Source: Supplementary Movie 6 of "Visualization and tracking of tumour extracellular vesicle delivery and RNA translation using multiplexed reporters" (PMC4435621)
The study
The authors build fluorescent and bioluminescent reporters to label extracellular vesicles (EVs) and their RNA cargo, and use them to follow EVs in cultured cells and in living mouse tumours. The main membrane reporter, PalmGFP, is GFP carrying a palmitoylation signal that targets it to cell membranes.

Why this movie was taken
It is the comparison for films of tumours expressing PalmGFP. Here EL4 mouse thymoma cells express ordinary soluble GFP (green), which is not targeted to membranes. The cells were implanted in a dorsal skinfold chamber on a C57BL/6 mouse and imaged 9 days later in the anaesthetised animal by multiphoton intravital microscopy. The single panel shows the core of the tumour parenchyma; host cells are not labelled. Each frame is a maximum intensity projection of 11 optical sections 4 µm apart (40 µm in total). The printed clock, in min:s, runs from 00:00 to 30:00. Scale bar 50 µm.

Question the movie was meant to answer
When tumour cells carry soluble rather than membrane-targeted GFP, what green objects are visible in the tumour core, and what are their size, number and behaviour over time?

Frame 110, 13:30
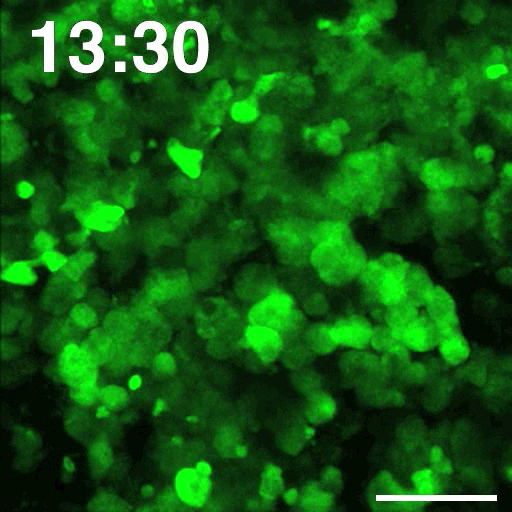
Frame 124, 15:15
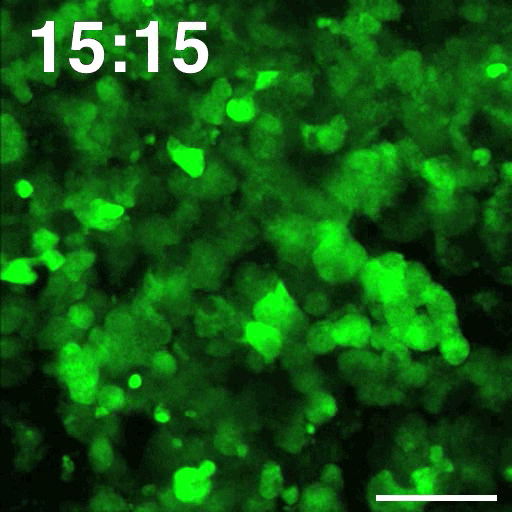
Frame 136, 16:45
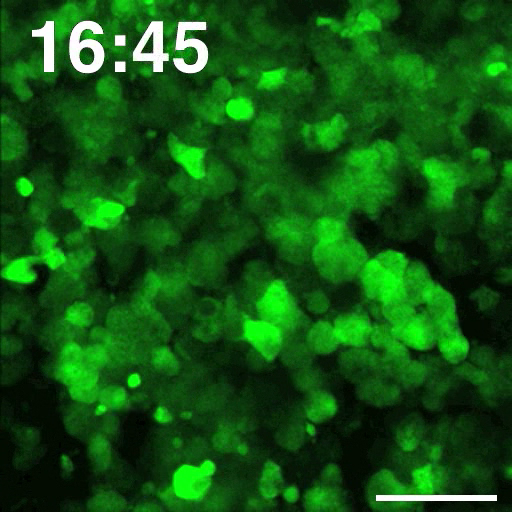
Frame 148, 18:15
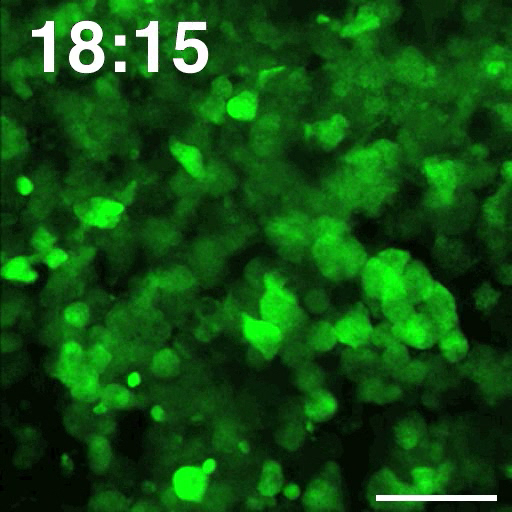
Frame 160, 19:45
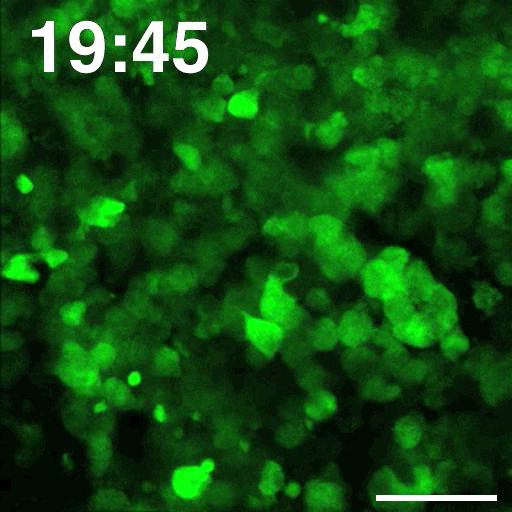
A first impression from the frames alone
The travelling body moves straight toward the rod's stationary smaller remnant and settles there, as if reeled in along an invisible tether. Seen: after the rod loses its middle (about 13:15-13:30), the larger piece and the small sliver lie roughly 14-17 µm apart. The sliver stays almost fixed. From about 20:45 the larger piece moves mainly toward it, closing to about 10 µm at 22:15 and 6 µm at 24:30. It meets the sliver at about 24:45 and then only reshapes beside it to 30:00. Inference: free wandering would not be expected to end at the former partner, so this favours one small cell or cytoplast with an anchored tip and a very thin tether too poor in cytosolic GFP to detect. The alternatives are a motile anucleate fragment following a track, both pieces being carried in one unlabelled host cell, or chance. It matters because what looks like shedding in a cytosolic-GFP movie may be reversible draining of a neck, which would lead to overcounting of large vesicles.

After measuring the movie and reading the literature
Green cell fragment meets its old piece again
In one event in one living mouse tumour, a small shape-changing green body appears to break in two and meets its smaller piece again eleven minutes later, but for most of the way its path pointed nearer to another green spot, so the film gives no good evidence that a hidden thread reeled it in.

What would settle this cannot be run here: the movie has one colour, no membrane or nuclear label, no host label, and depth is projected away. The following rests on one event, about 46 time points from split to contact.

The event is real; the reeling-in is not what the tracks show. A bright elongated body in the tumour core is continuous until frame 105, opens a gap at 107 and becomes a large piece and a small sliver. Eleven minutes later, at frames 199-201, the large piece touches the sliver in projection and moves over its place.

The reader's distances hold, but the path is not straight. The pieces came to 10.2 µm at frame 137, parted to 16.9 µm at 153, and closed for good only from about 19:15. The body travelled about 25 µm for 11 µm net. In the main approach, frames 155-181, its displacement was 31° off the sliver and 7° off a third green spot not seen to derive from the rod. In 4 of 6 segments it pointed nearer that spot, in one nearer the sliver. It came alongside the third spot, then left it. This suits a small body wandering in a confined patch better than a shortening thread.

Several results go the other way. Late single steps lean to the sliver side (mean cosine 0.61-0.77), and one of two nulls from frame 155 gives 1.9%, though that start was chosen afterwards; from the split the nulls give 14-30%. Body and sliver axial motions are opposed (P about 0.03). A weak ridge lies between them at frames 137-143. I picked the third spot after viewing; it is faint at about frames 151-163 and its late position is limited by my tracking mask. So a tether is unproven, not excluded. A host phagocyte carrying all three spots is also possible, as is plane sampling: signal falls by almost half at the split and recovers.

No other soluble-GFP movie repeats it (0 of 1). Movie 4, with a membrane label, has a 1 µm vesicle that parts and returns, which the authors call tethered. The text read and Figure 5 do not report this event; most supplementary pages were not seen.

The nearest paper opened shows perturbed dendritic cells rupturing into motile pieces; apoptotic T cells with strings and motile lung cytoplasts are related. What is left as new is one tumour example where the pieces meet again, cause unknown. Apparent separation in a soluble-GFP projection need not mean permanent shedding.

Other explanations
1. One unlabelled host cell (a phagocyte) holds all three spots (about 25%). FOR: the three stay near each other for 30 min and end closely grouped; the paper suggests apoptotic bodies for large soluble-GFP objects and non-visualised motile cells for moving clusters. AGAINST: they do not translate as a cluster; the body passes the third spot and leaves it; at roughly 7 µm it exceeds the paper's 'up to 5 µm', and its strong reshaping is unlike a cargo sphere. Untested: no host label.
2. Anchored tip with a thin GFP-poor tether (about 20%). FOR: opposed axial motion (P about 0.03), late headings on the sliver side, facing points and weak ridge at about f137-147; Movie 4 shows a vesicle that separates with no visible bridge and returns. AGAINST: about 30° off the sliver until the last 1.4 µm; separation reopened to 16.9 µm; the body overshoots; no clear ridge for most of the interval. Untested: membrane continuity.
3. Sampling effect: the neck dips between 4 µm planes or dims, so no real break (about 10%; overlaps with 2). FOR: signal falls by almost half, then recovers. AGAINST: the gap lasts 11 min and the pieces move separately.

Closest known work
Nearest: PMC7265309 (opened): dendritic cells with disturbed microtubule/Lfc control get entangled, lose coherence and rupture into motile pieces or migratory cytoplasts. Same: a moving body breaks into pieces. Different: drug or knockout, dendritic cells, gels and channels; no return to a lost piece in the passages read. Left as new: one unperturbed tumour example in vivo in which the pieces meet again, mechanism unknown.
PMC4490561 (opened): apoptotic T cells separate blebs by string-like apoptopodia, bodies about 5 µm. Same: T-lineage, similar size, thin connections. Different: in vitro, induced apoptosis, no return in the passages read.
PMC13419584 (opened, a check, preprint): motile neutrophil cytoplasts in lung. Same: motile anucleate pieces in vivo. Different: neutrophils, nuclear dye, no rejoining in the passages read.
PMC4435621 (source, opened): tethered 1 µm vesicle that parts and returns. Same: reversible apparent detachment in an EL4 tumour. Different: membrane label, far smaller, attached to an intact cell.
Searches showed nothing closer by title or abstract.

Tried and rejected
Drift as the cause of the approach: rejected, local drift subtracted. Opposed body-sliver motion as proof of a tether: not accepted; P about 0.03, one post hoc pair, and the sliver's shape change shifts its centroid; but the opposite sign for the third spot may itself be biased by the tracking mask. Bridge test: detects the joined state but is inconclusive for a thin tether in soluble GFP. Summed intensity as volume conservation: not usable, high pixel values and 4 µm planes. Movie 7's fastest small track (415,125): separates from a brighter region without clear return, crowded and dimming field; not counted. Lasting fusion: not shown.

